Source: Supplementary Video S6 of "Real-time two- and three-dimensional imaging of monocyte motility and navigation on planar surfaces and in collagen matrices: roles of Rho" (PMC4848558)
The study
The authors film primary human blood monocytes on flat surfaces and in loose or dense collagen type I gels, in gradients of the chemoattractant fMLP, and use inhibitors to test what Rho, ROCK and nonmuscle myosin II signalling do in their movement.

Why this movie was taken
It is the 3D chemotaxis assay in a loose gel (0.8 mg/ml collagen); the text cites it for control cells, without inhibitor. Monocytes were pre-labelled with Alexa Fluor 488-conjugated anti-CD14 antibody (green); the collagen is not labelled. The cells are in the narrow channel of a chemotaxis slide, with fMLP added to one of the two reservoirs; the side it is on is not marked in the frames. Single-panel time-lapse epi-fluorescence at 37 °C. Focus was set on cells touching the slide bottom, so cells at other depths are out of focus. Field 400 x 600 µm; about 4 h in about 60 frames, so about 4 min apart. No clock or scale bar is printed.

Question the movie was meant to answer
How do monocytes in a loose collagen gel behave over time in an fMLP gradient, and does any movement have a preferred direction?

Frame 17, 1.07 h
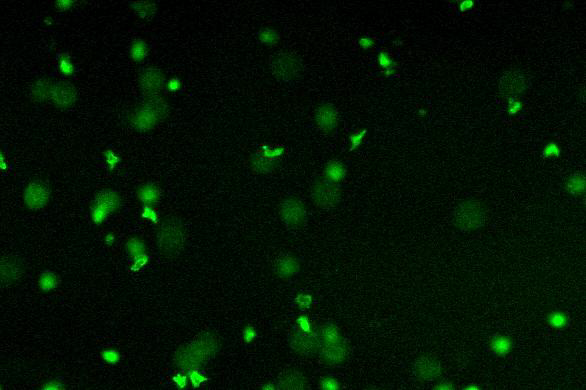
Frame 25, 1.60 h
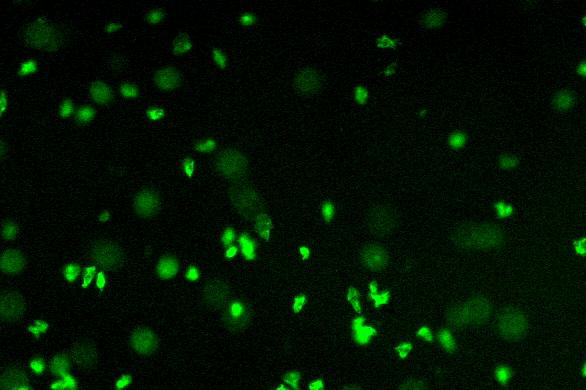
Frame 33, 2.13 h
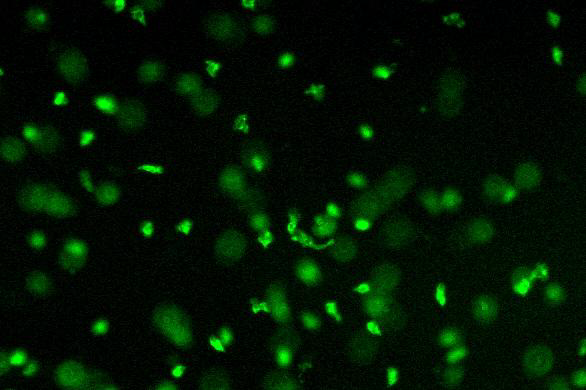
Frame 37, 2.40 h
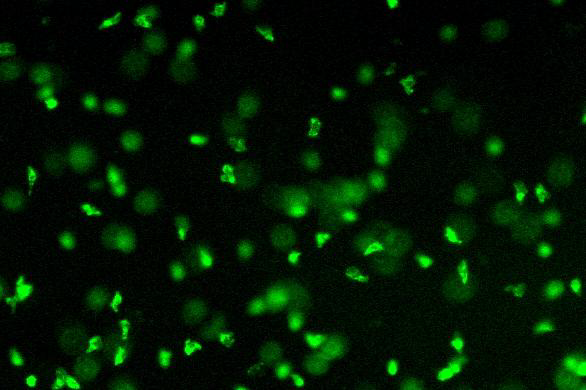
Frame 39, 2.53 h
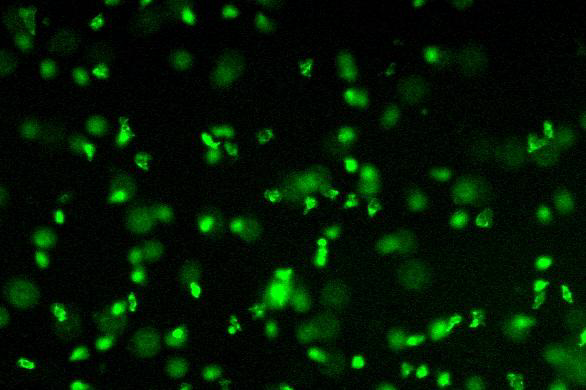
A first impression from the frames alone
Monocyte density nearly triples behind an advancing influx, which uniform drift up a gradient cannot explain. Seen: about 50 bright cells were detectable for the first hour, nearly tripling by about 2.9 h and then levelling off. A crowded band appears along the entry edge at about 1.1-1.3 h, and its foremost cells reach the formerly sparse middle and right by about 2 h. Inference: an evenly seeded population moving at one speed should keep its density or deplete. A rise needs denser seeding upstream, faster cells behind slower ones, accumulation before the exit edge, or cells settling from unseen depths. Relay signalling or a self-generated gradient that compresses cells into a band is also possible but not shown. The later plateau may mean inflow has come to match outflow.

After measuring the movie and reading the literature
A denser crowd of monocytes probably drifts into view
In one movie the number of monocytes in view more than doubles, most likely because a more crowded group already moving up the gradient enters from the low-attractant side, although some cells may have come into view from another depth.

The decisive tests (whole-channel images, depth counts over time, a no-fMLP control, relay inhibitors) cannot be run on this movie, and one test I could run came out mixed.

Seen: monocytes in a loose gel rise from 57-67 to about 158 in view, 2.4-fold, then level off; total fluorescence rises 2.3-fold in step, and isolated cells keep the same brightness. So cells are gained. Whole-width filling runs bottom to top in all 8 bands, although only the middle third shows this cleanly when the width is split, and the front's speed (about 4.3 um/min) is poorly fixed. Of tracks lasting at least five frames, 51 of 58 ahead of the front and 46 of 55 behind it go up the image.

Two methods agree that drift ahead of and behind the front is alike, but disagree on its size: about 2 um/min from tracks, which read somewhat low in simulations, and about 4 for the moving part of pair displacements. The paper's speed and index imply about 2. Drift also rises as the front passes and falls later, so it is not strictly uniform.

With pair drift, lateral inflow predicts +13.0 against +12.4 observed in frames 15-30 and +16.7 against +12.6 in frames 30-45; it fails late, +7.8 against -3.1. With track drift it would cover roughly 60% of the rise. Track starts exceed ends inside the field by 22 and 19, more than simulated advection and close to simulated settling, while bottom-edge starts exceed simulated settling. A share of cells may therefore come from other depths, although doubled fluorescence and a 70 um channel argue against that as the main source.

The best account, about 70%, is a denser upstream population carried in by ordinary directed movement. The first reader's logic holds for an evenly seeded field; uneven seeding, which the reader listed, removes the puzzle. Why upstream is denser is untested: 8 ul was drawn into a channel of about 0.14 ul, between much deeper reservoirs.

Relay or self-generated gradients are not excluded, but the nearest study opened, on macrophages and C5a, reports reduced chemotaxis behind the wave, unlike here. The 2D movie rises only 1.4-fold. No figure examined (2, 3, 5-8) nor the supplement reports cell density. The value is a caution: cells tracked late in this assay may have entered from outside the field.

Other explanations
1. Cells coming into view from other depths (about 12% as main cause; a minor share is quite possible). For: the interior-start excess; fine-detail fraction rising from 0.048-0.056 to about 0.065; sharp objects rising 2.5-fold while blurred rise about 1.3-1.8-fold depending on baseline. Against: total fluorescence doubles with the count; isolated wide blobs do not decline (0.27, 0.33, 0.33, 0.36); ordered bottom-to-top filling; by inference a 70 um channel leaves little truly unseen depth.
2. Fast cells running ahead or catching slower ones (about 8% as main cause). For: front faster than mean tracked drift; half-field fits of 15.0 vs 12.0 px/frame in frames 15-30; drift rises as the front passes. Against: no ahead/behind difference in front-aligned data by either method.
3. Relay or self-generated gradient (about 6%). For: an advancing front and faster drift during its passage. Against: no crest or trough, directed tracks persist behind it (46 of 55). Untested.
4. Accumulation or slowing before the exit (about 2% for the rise). Filling starts at the entry side. Late slowing (tracks 1.25 um/min) could help hold the plateau.
5. Detection artefact (about 2%). Background falls from 14 to 4, but blob brightness is steady and fluorescence agrees.

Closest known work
Nearest: PMC13061319 (opened in passages). Macrophages enter a chamber bridge from a cell-filled well as a front wave, in uniform C5a and also in an imposed gradient, by depleting C5a, with reduced chemotaxis behind. Same: myeloid cells advancing as a front from the cell-rich side. Differs: attractant, chamber, 6-18 h timescale; here drift behind is undiminished and there is no crest.
PMC3118187 (opened in passages): this chamber's design, intended to give symmetrical initial cell distribution, with 0.8 mm reservoirs and 70 um slit; no influx front in passages read.
PMC7066204 (opened in passages): self-generated waves that leave cells behind.
PMC3526591 (opened in passages): neutrophils in collagen toward IL-8, similar speeds; no density front in passages read.
PMC6909357 (opened in passages): many-cell 3D assay; no influx front in passages read.
What is left as new: only that one published monocyte movie shows an uneven population entering the tracked field.

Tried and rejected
Displacement-peak location locked onto stationary objects; replaced by two-component fits tested on synthetic points (within about 1.2 px/frame, biased low). Detrended lag correlations too noisy for repeated sub-bands. Per-third front timing too noisy on left and right, and simulated half-crossings are also often disordered, so the ordering test is weak. Track-based entry/exit counting is heavily fragmented: interior starts outnumber edge starts in both real and simulated data.

